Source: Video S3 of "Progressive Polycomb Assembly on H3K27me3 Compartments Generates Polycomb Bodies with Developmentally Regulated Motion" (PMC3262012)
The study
The authors use fluorescent fusion proteins, immunostaining and FISH in fly embryos to study where Polycomb group proteins sit in the nucleus, and track Polycomb bodies and chromatin domains over time at different stages of embryogenesis.

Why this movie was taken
It follows general chromatin, for comparison with Polycomb bodies filmed in other movies. Living embryos express the histone variant H2Av fused to GFP (shown in grey; brighter means more H2Av-GFP), used to follow histone-dense chromatin domains. The cells are epidermal, in the anterior part of the embryo. A title card is followed by clips from embryos at stages 5 (cellularization of the blastoderm), 11 (germ band elongation) and 15 (later), with the stage printed in yellow. Each clip is a 2D confocal time-lapse, one image every 250 ms for 15 s. Original pixel size was 48 nm; the displayed scale and playback speed are not given, no clock is visible in the frames seen, and frames may be repeated.

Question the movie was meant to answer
Do chromatin domains move within the nucleus over 15 s, how, and does this differ between stages?

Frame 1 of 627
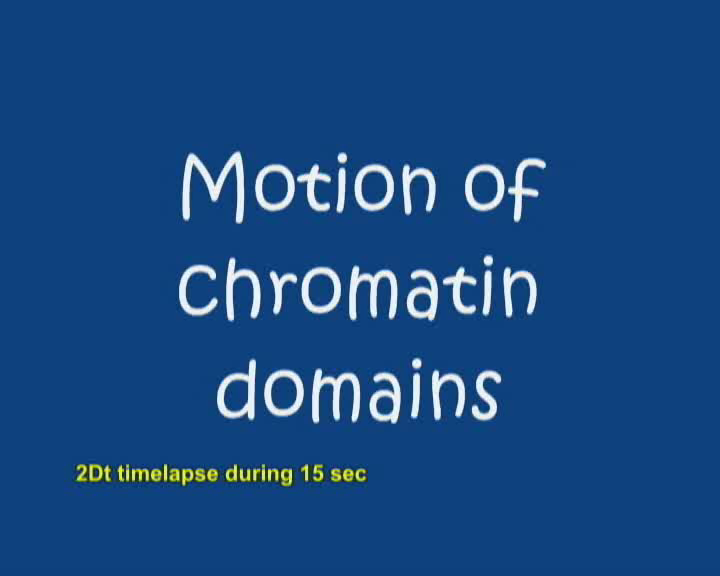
The system is the interphase nucleus of living fly epidermal cells, where DNA wrapped on histones is packed unevenly. H2Av, the only H2A variant in Drosophila and the counterpart of both H2A.Z and H2A.X, is built into nucleosomes across the genome, so H2Av-GFP mainly reports how much chromatin lies at each spot: compact domains shine, while open chromatin and the nucleolus are dimmer.

Chromatin in other nuclei is known to jiggle constantly. Thermal forces and ATP-dependent activities such as remodelling and transcription push it, while its polymer connections, neighbouring chromatin and attachments to the lamina hold it back, so a locus usually explores only a small volume within seconds. Whole nuclei can also drift or rotate, which must be separated from movement inside them.

The experiment asks how freely these domains move at stages 5, 11 and 15, as rapid early cycles give way to longer interphases and differentiation. My expectation is that motion becomes more restricted with age, giving a baseline for judging Polycomb bodies. Fifteen seconds captures local motion, not slow reorganization.

No nucleus is visible yet: this title card announces only a 15 s single-plane time-lapse, so the chromatin's state cannot be judged.

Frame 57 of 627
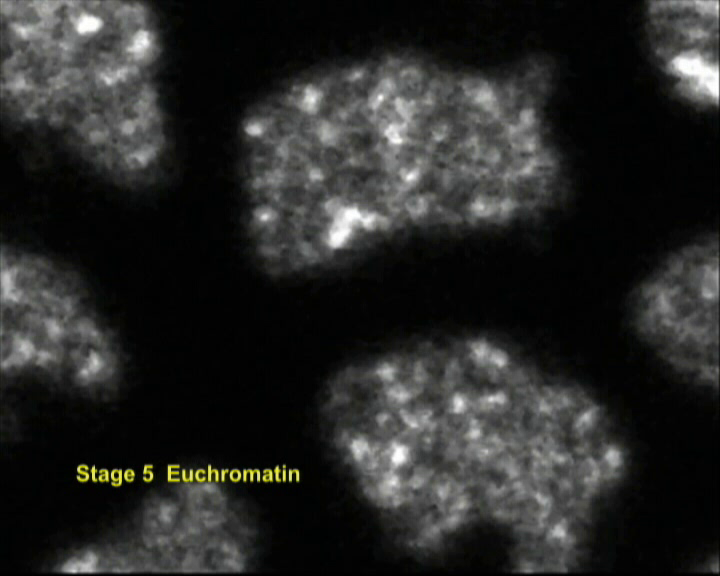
At stage 5, these nuclei are in interphase, with chromatin spread throughout as a fine mesh rather than packed into mitotic chromosomes. H2Av-GFP is concentrated in many small domains separated by dimmer, more open chromatin. The label calls this euchromatin, so these scattered domains are probably the ones to follow. Two nuclei also have a much larger, brighter clump at their edge, which may be heterochromatin: in other fly embryos, pericentromeric heterochromatin grows and fuses during the long interphase of cycle 14 and comes to abut the lamina (PMC12717012), while zygotic transcription also rises sharply.

The nuclei are angular, and one is deeply notched. During cellularization, microtubules and the lamina-associated protein Kugelkern are known to elongate nuclei and fold their envelopes, so this optical section probably cuts through such folds. The envelope shape matters because chromatin tethered to it could be carried along if it flexes.

With only one view of these nuclei so far, domain movement cannot yet be judged.

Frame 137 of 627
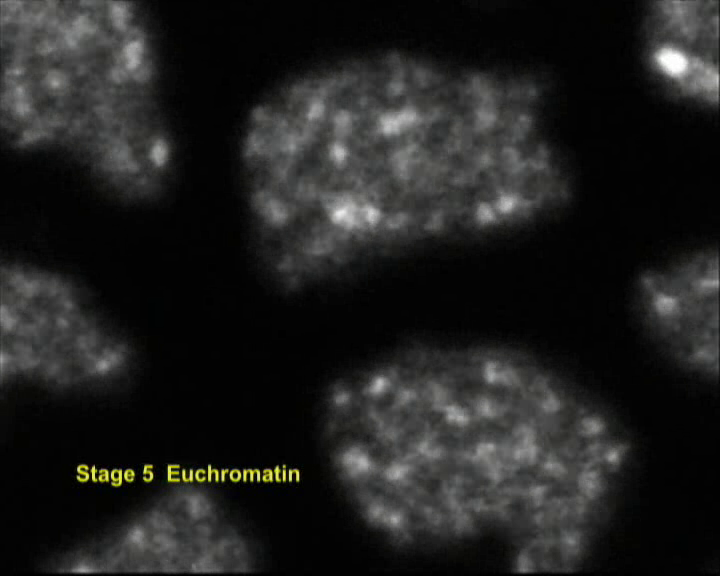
Chromatin in these stage 5 nuclei is locally mobile: within a clip lasting at most 15 s, many small H2Av-GFP domains shift, merge, split or fade from view while the nuclear outlines change little. Whole-nucleus drift therefore cannot explain most of the reshuffling: even with nuclear drift and rotation removed, the mesh loses more than half of its pattern within about 5 s. Histone exchange is generally too slow to remodel domains this quickly, so chromatin is probably flexing locally and carrying domains in and out of the optical section.

The large clump in the upper central nucleus stays near the same border but changes from an angular mass to a rounder, patchy one and then a broader, lobed one. It behaves like a deformable cluster held in place, perhaps by its size, sticky heterochromatin or envelope attachment. The similar clump in the neighbouring nucleus becomes more compact without leaving its own border.

The larger clump's dimming need not mean decompaction; bleaching or a small focus change could produce it. Whether the small domains' motion is confined requires following them relative to their nuclei.

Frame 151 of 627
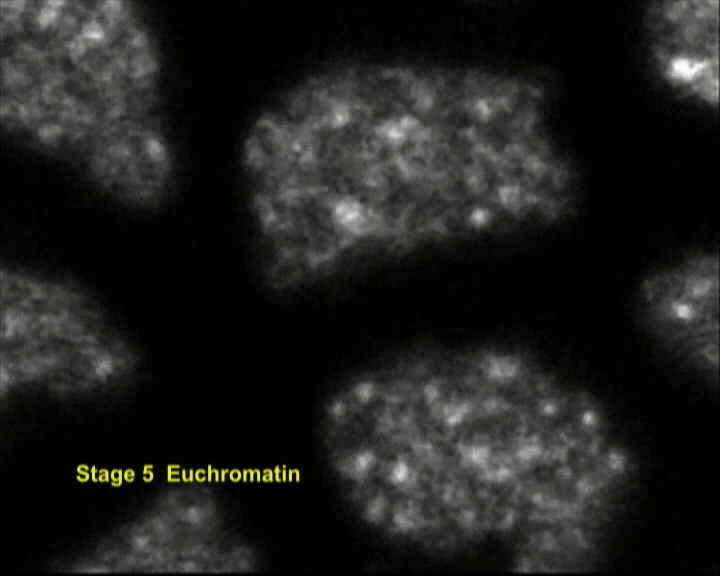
Chromatin in these stage 5 nuclei keeps fluctuating, but its denser domains appear to be held near their starting positions. In the upper central nucleus, the clump by the lower border contracts from two lobes into one rounder body without leaving its neighbourhood, and an interior domain changes shape yet stays recognisable. Of two foci near the same border, one remains distinct while its partner becomes more diffuse. The finer mesh between them is rearranged more thoroughly.

This is what confined motion of a tethered polymer would look like: thermal and probably ATP-dependent forces shake the fibre, while its connections and crowded surroundings limit travel. Larger domains may hold position better because more fibre must move together. In the lower nucleus, one focus dims and brightens again at nearly the same place, probably by dipping out of the optical section and back. Over the clip, the foci that stay recognisable wander only about 2% of the nuclear length around their mean positions, which supports confinement for the denser domains; the fine mesh changes too fast to follow piece by piece.

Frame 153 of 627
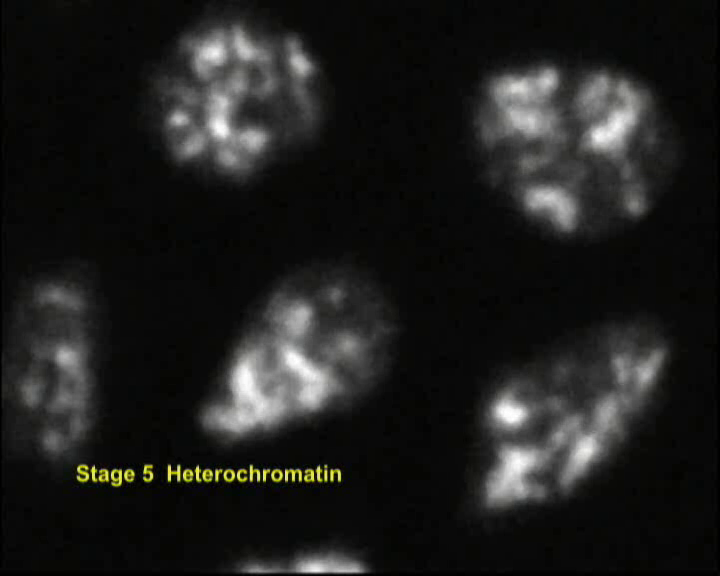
These stage 5 nuclei hold their densest chromatin in a few large, interconnected masses, which the label identifies as heterochromatin. The switch is a cut to another clip, so the fine mesh did not condense into these clumps. H2Av-GFP forms thick ribbons and lobes beside much dimmer nucleoplasm, and in the lower central nucleus most of the bright material is gathered toward one end.

In fly blastoderm nuclei, chromosomes are known to keep a Rabl arrangement, with centromeres and their flanking repeats apical and the arms extending basally. This section therefore probably cuts closer to the apical end, through the chromocenter, while the previous clip cut through the arms. The dim gaps could be less compact chromatin or nucleolus. Compared with these masses, the bright clumps I called possible heterochromatin earlier are small, so that identification is less secure.

Such large, cohesive masses should move less than euchromatin, but one moment cannot test that.

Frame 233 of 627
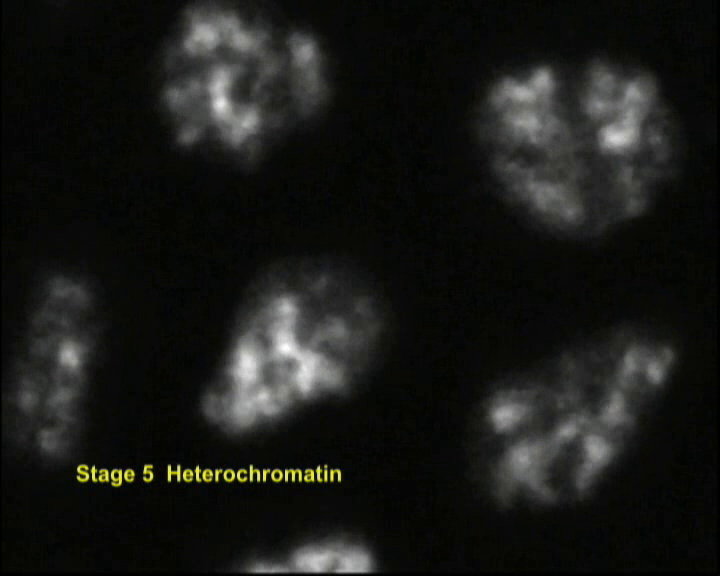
Heterochromatin in these stage 5 nuclei flexes but keeps its large-scale layout, as expected if many repeats cohere into clusters whose parts can still bend. In the lower central nucleus, an upper lobe and a neighbouring streak join early into a forked body that then holds its place. The upper left nucleus keeps its central ribbon, while smaller foci in the dim part of the central nucleus blur and reshape more.

Some masses do change: the curved one in the upper right nucleus fades gradually while its two upper neighbours persist, and in the lower right nucleus a bright focus dims late and its thick lobe becomes diffuse. Such local loss is probably partly chromatin leaving the optical section through bending or nuclear tilt; bleaching alone should dim everything alike. Whole nuclei also shift by different amounts, up to about a tenth of a nuclear diameter, so internal motion must be measured relative to each nucleus. On that basis these nuclei keep roughly three quarters or more of their pattern over 5 s, against less than half in the euchromatin clip.

This fits my prediction that heterochromatin is steadier than euchromatin, although larger bodies are also easier to recognise.

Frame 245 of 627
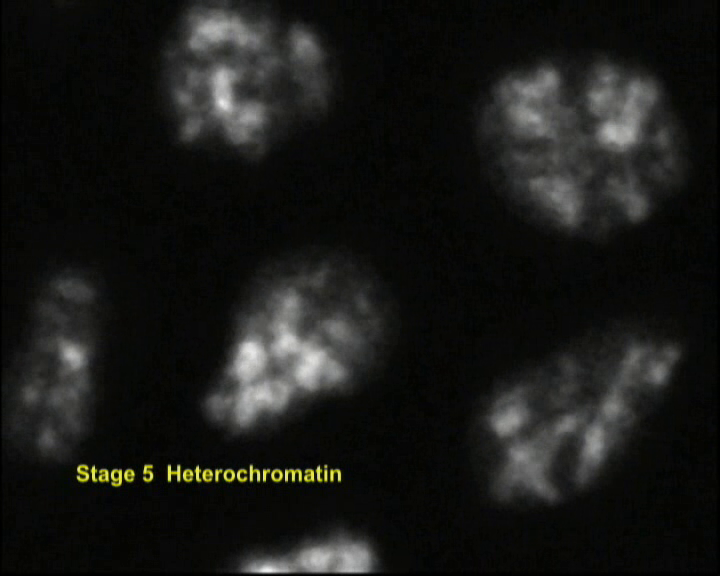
Heterochromatin in these stage 5 nuclei is flexing in parts rather than moving as one rigid block. In the lower central nucleus, the upper arm of the forked body fades progressively, while the lobe beside it stays bright and becomes a more distinct, rounded body. The junction and the right-hand mass keep their places, so the cluster coheres while its arms bend independently. Because one arm dims while its neighbour does not, the arm probably swings out of the optical section; histone loss would be unlikely this fast.

In the lower right nucleus, patches along one flank line up into a longer, straighter band, and in the upper right nucleus a lower focus becomes clearer as its larger upper masses persist. Slight nuclear tilt could contribute to both. Overall, the large-scale layout survives, which still favours locally constrained motion over free travel.

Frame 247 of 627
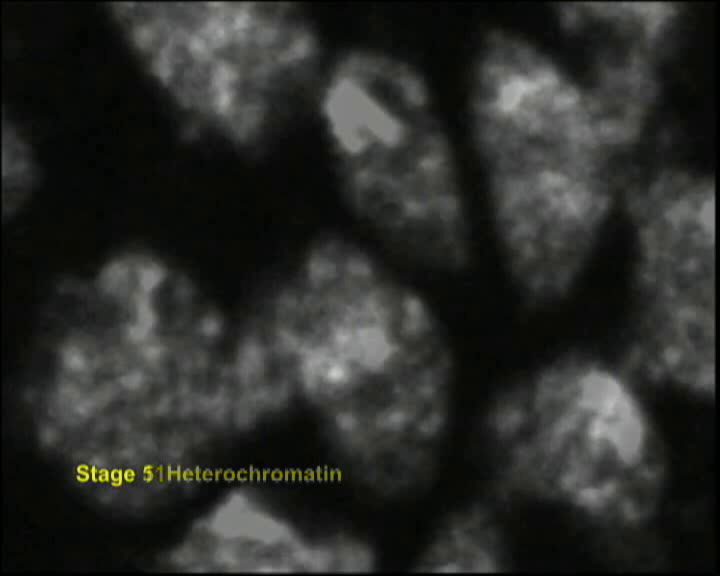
This view catches a stage 5 clip giving way to a stage 11 one, with both embryos' nuclei superimposed and both labels showing, so nuclei that seem joined have not fused and no stage 5 ribbon condensed here. The flat, dense masses belong to the stage 11 nuclei: in the upper central, lower right and bottom ones, much of the densest chromatin is gathered into one mass toward a border, probably the chromocenter, where pericentromeric repeats cluster. Nuclei showing only a small patch may simply be sectioned away from theirs, and the mesh cannot yet be assigned to either embryo.

In other fly embryos, H3K9 methylation is already present soon after fertilization and is concentrated on pericentromeric repeats by cycle 14 (PMC11217351), where with HP1 it could help consolidate them. The dim pocket beside the upper central mass may be the nucleolus, since rDNA lies within sex-chromosome heterochromatin. The masses look uniform because their signal is saturated, so internal rearrangements would be hidden. A more cohesive chromocenter should move less, but one moment cannot test this.

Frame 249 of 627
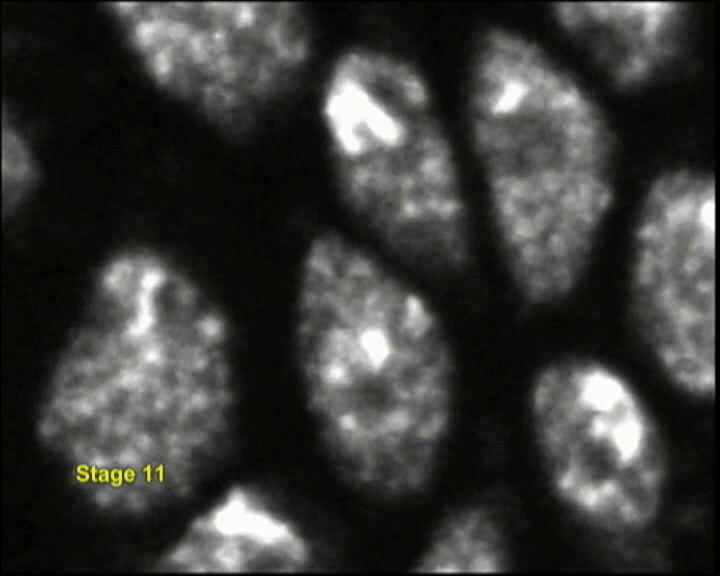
Stage 11 chromatin can now be read on its own: each nucleus combines a fine H2Av-GFP mesh with one or a few dense bodies. The older clip has disappeared, so the apparent separation and brightening of nuclei since the blend are not chromatin events.

The large masses in the upper central, lower right and bottom nuclei remain, so reading them as chromocenters still holds. Other nuclei have only a short rod or compact focus, perhaps because the section catches just the edge of their chromocenter. Dim pockets lie beside the dense bodies in several nuclei, including the central and lower right ones, which modestly supports a nucleolus next to rDNA-bearing heterochromatin, though a nucleolar marker would be needed to confirm it.

The nuclei are smooth ovals, without the deep notch seen at stage 5. Chromatin movement at this stage cannot yet be judged.

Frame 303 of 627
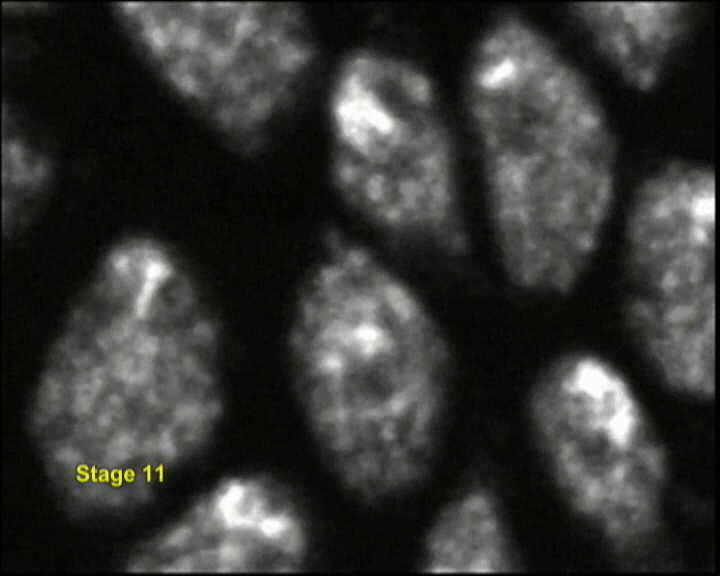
Stage 11 chromatin keeps its dense bodies anchored within each nucleus while the finer mesh around them keeps reshuffling. The rod in the upper right nucleus travels only as far as its nucleus does. The left nucleus's rod tilts by about 10 degrees without leaving its end, and roughly half of that tilt comes from the nucleus itself turning in the section. The central focus stays beside the same dim pocket, blurring mainly late. The lower right nucleus likewise keeps its pocket at the same spot beside its mass, becoming only slightly shallower late. Such lasting pairings fit a nucleolus beside heterochromatin.

Smaller peripheral foci in the left and central nuclei fade, probably partly by leaving the section: neighbouring nuclei shift by different amounts and the central one's tip narrows, suggesting tissue movement or nuclear tilt.

The bottom nucleus's mass resolves from a uniform cap into lobes around a dimmer centre. Falling saturation as the signal dims may reveal existing structure, so this need not mean decondensation. The dense bodies flex about as much as the stage 5 heterochromatin did, so greater cohesion with age is not evident here.

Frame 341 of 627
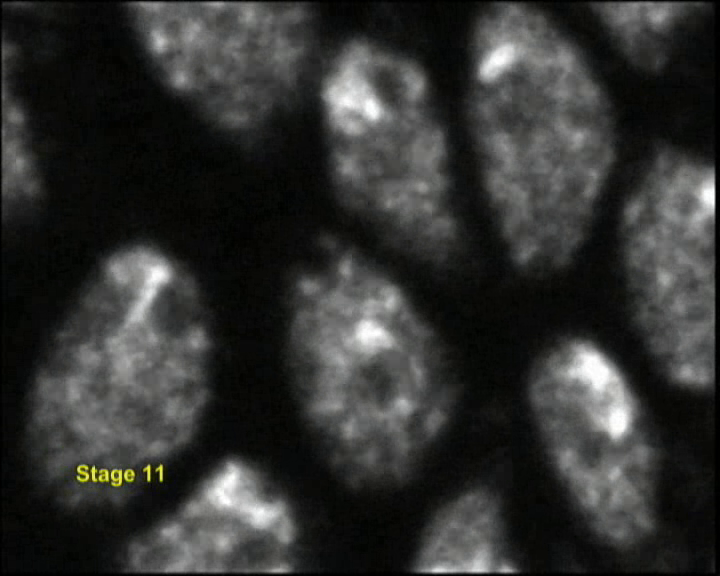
Stage 11 heterochromatin stays anchored but is not rigid: its dense bodies bend and change outline without leaving their place in each nucleus. The left nucleus's rod extends gradually into a longer, slanted bar between two dim pockets, with its outer end still near the nuclear tip. More of one fibre bundle has probably come into the section as the nucleus turns further, since compaction would be less likely this fast. In other fly embryos, pericentromeric heterochromatin at this age can stretch between the rDNA at the nucleolus and the nuclear edge (PMC12717012), which would look like such a bar. The upper central chromocenter dims and becomes more lobed, yet keeps hold of a dark pocket rimmed by thin chromatin.

The central nucleus's main focus blurs, then becomes compact again beside its own pocket, and the lower right mass keeps its pocket too.

Nuclei sway together sideways, and several creep in one direction while the left and central ones do not, pointing to embryo and tissue movement. Relative to their nuclei, the dense bodies therefore travel little, while the mesh keeps reshuffling.

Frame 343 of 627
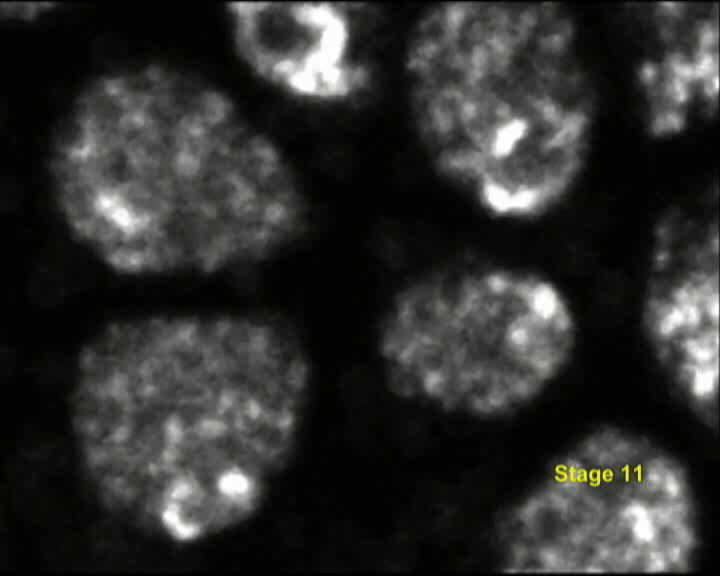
These stage 11 nuclei carry their dense chromatin as several bodies grouped at one end, rather than one chromocenter. This is a cut to another clip of the same stage, with different nuclei, so nothing was rearranged since the last view. In the lower left nucleus, a round H2Av-GFP body and a curved one sit near the same border. The upper right nucleus has an inner body and a border cap on opposite sides of a dim pocket, and the nucleus at the top edge wraps a thick, lobed band around a darker one.

Such pockets are probably nucleoli, since heterochromatin around the rDNA often lines the nucleolar surface; a section through a shell would show it as separate patches. My single "compact mass" was therefore too simple a picture of stage 11, although these bodies may join above or below the section. Paired bodies and pockets within one nucleus offer internal landmarks for separating chromatin movement from nuclear drift, but this moment alone shows no movement.

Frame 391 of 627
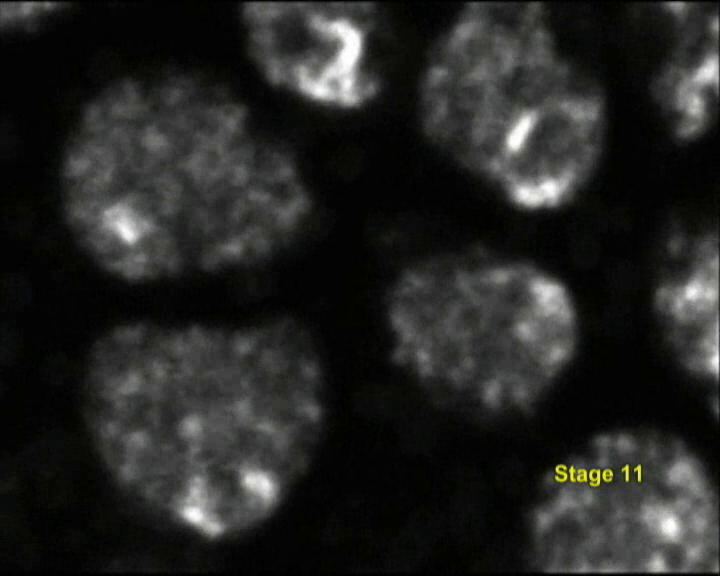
Stage 11 heterochromatin keeps its internal layout even as the nuclei drift and turn, which points to strong local constraint. In the upper right nucleus, the inner body narrows into a straighter rod, but rod and border cap stay on opposite sides of the same dim pocket at a similar spacing while the whole nucleus rotates by several degrees. That stability supports a nucleolus with attached heterochromatin. The lower left nucleus also keeps its two bodies at one border, although both change outline and the round one dims and broadens late.

The two upper nuclei carry flank indentations that keep about the same depth throughout, so "smooth ovals" holds for only some stage 11 nuclei. The smaller central nucleus does gain shallow dents, and the lower left nucleus's flat edge becomes slightly concave; cytoskeletal forces may be pressing on them, or tilt may bring existing folds into the section.

The smaller central nucleus's border focus spreads and fades while the upper right rod stays bright, so bleaching alone is unlikely to explain it; chromatin is probably also leaving the section. The fine mesh continues to reshuffle.

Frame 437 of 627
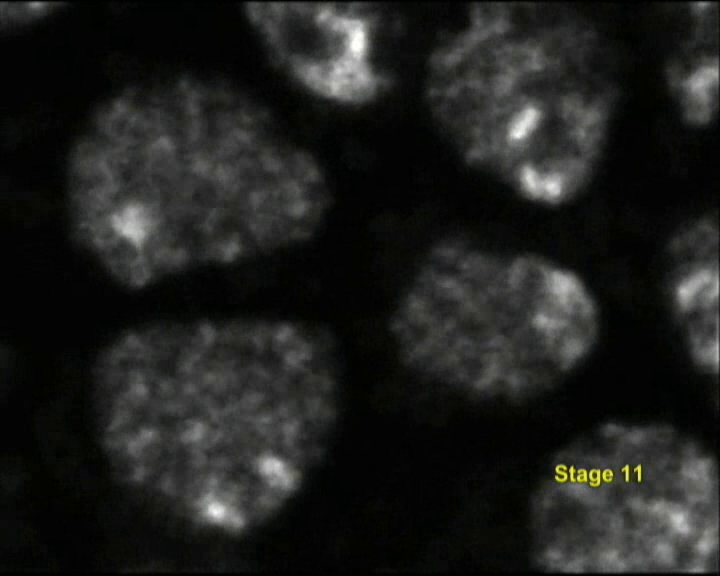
Stage 11 heterochromatin moves with its nucleus rather than through it. As the lower left nucleus drifts sideways and turns slightly, both border bodies travel together and keep their spacing to within about 3%. Its inner body dims and spreads, then becomes compact again, so it probably dipped out of the section and returned. In the upper right nucleus, the rod shortens but stays about as far from the border cap, as attachment to a shared nucleolus or the envelope would predict.

Within that stable layout, the bodies still flex: the cap resolves early into two joined foci, perhaps as neighbouring repeat blocks bend apart. The chromatin rim on the pocket's far side breaks into mesh and the pocket shrinks in this section, probably through slight tilt.

The flank indentations of both upper nuclei persist. The upper right one deepens midway and then returns to its earlier depth, while the upper left one hardly changes, so the outlines fluctuate a little without a lasting change of shape. The central nucleus also lengthens slightly, yet its dense patch stays at the same end.

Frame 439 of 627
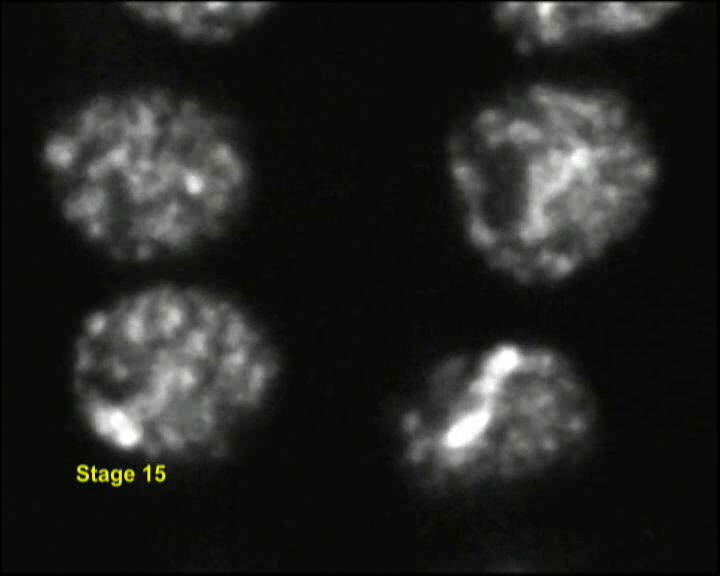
These stage 15 nuclei package their chromatin into coarse, well-separated domains, with dim gaps between them and dense bodies in some nuclei. This is a cut to an older embryo, so no stage 11 domain moved or condensed here. By now most fly epidermal cells are known to have left the cell cycle in G1 and begun differentiating, which could favour more settled compartments, although clip-to-clip differences in focus or contrast could also sharpen the texture.

In the lower right nucleus, two dense H2Av-GFP bodies are joined by a thinner bridge beside a dim area, probably linked heterochromatin blocks lining a nucleolus. The upper right nucleus has an elongated pocket rimmed by chromatin, and the lower left one holds a dense body at its border beside another pocket. The upper left nucleus shows only small foci, perhaps because its chromocenter lies outside the section.

If constraint increases with age, these bodies and the mesh should now move less, but one moment cannot test that.

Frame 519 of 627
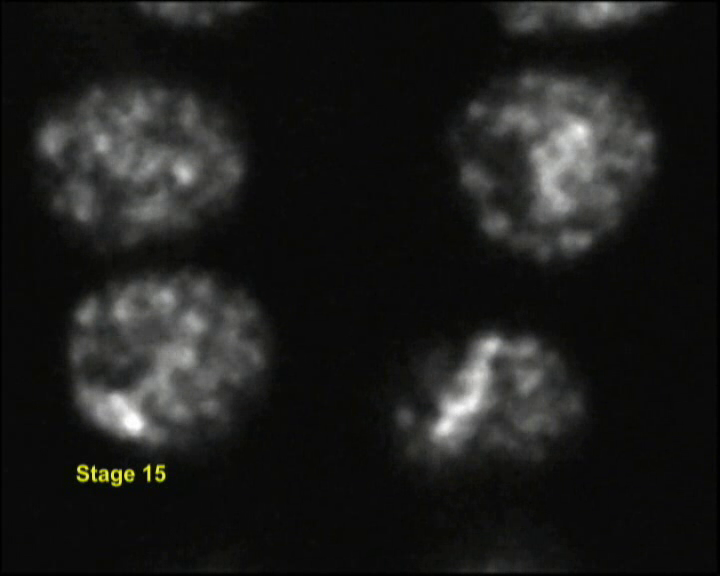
Stage 15 chromatin holds its arrangement closely: domains mostly ride with their nuclei, which drift together in one main direction while the upper right and lower left ones also turn by several degrees, pointing to embryo or tissue movement. Even small domains can be followed. The upper left nucleus keeps its interior focus and border focus at the same distance to within about 2%, and the lower left nucleus keeps its dense body at the border beside a pocket. With drift and rotation removed, the mesh keeps about four fifths of its pattern over 5 s, more than in most stage 11 nuclei. This fits tighter constraint with age, although section height also matters.

Heterochromatin still flexes. In the lower right nucleus, the two bright ends gradually lose their glare until the structure is a more even, slightly kinked band, with a thin arm along the border becoming clearer. It is probably one continuous band, rather than the two bridged blocks I described. The band dims in step with the rest of its nucleus, so bleaching explains this better than decompaction. The upper right nucleus's chromatin beside its pocket spreads into a thicker ribbon that nearly holds its brightness while the rest of the nucleus fades, so more chromatin has probably come into the section there. The pocket's persistence again suggests a nucleolus.

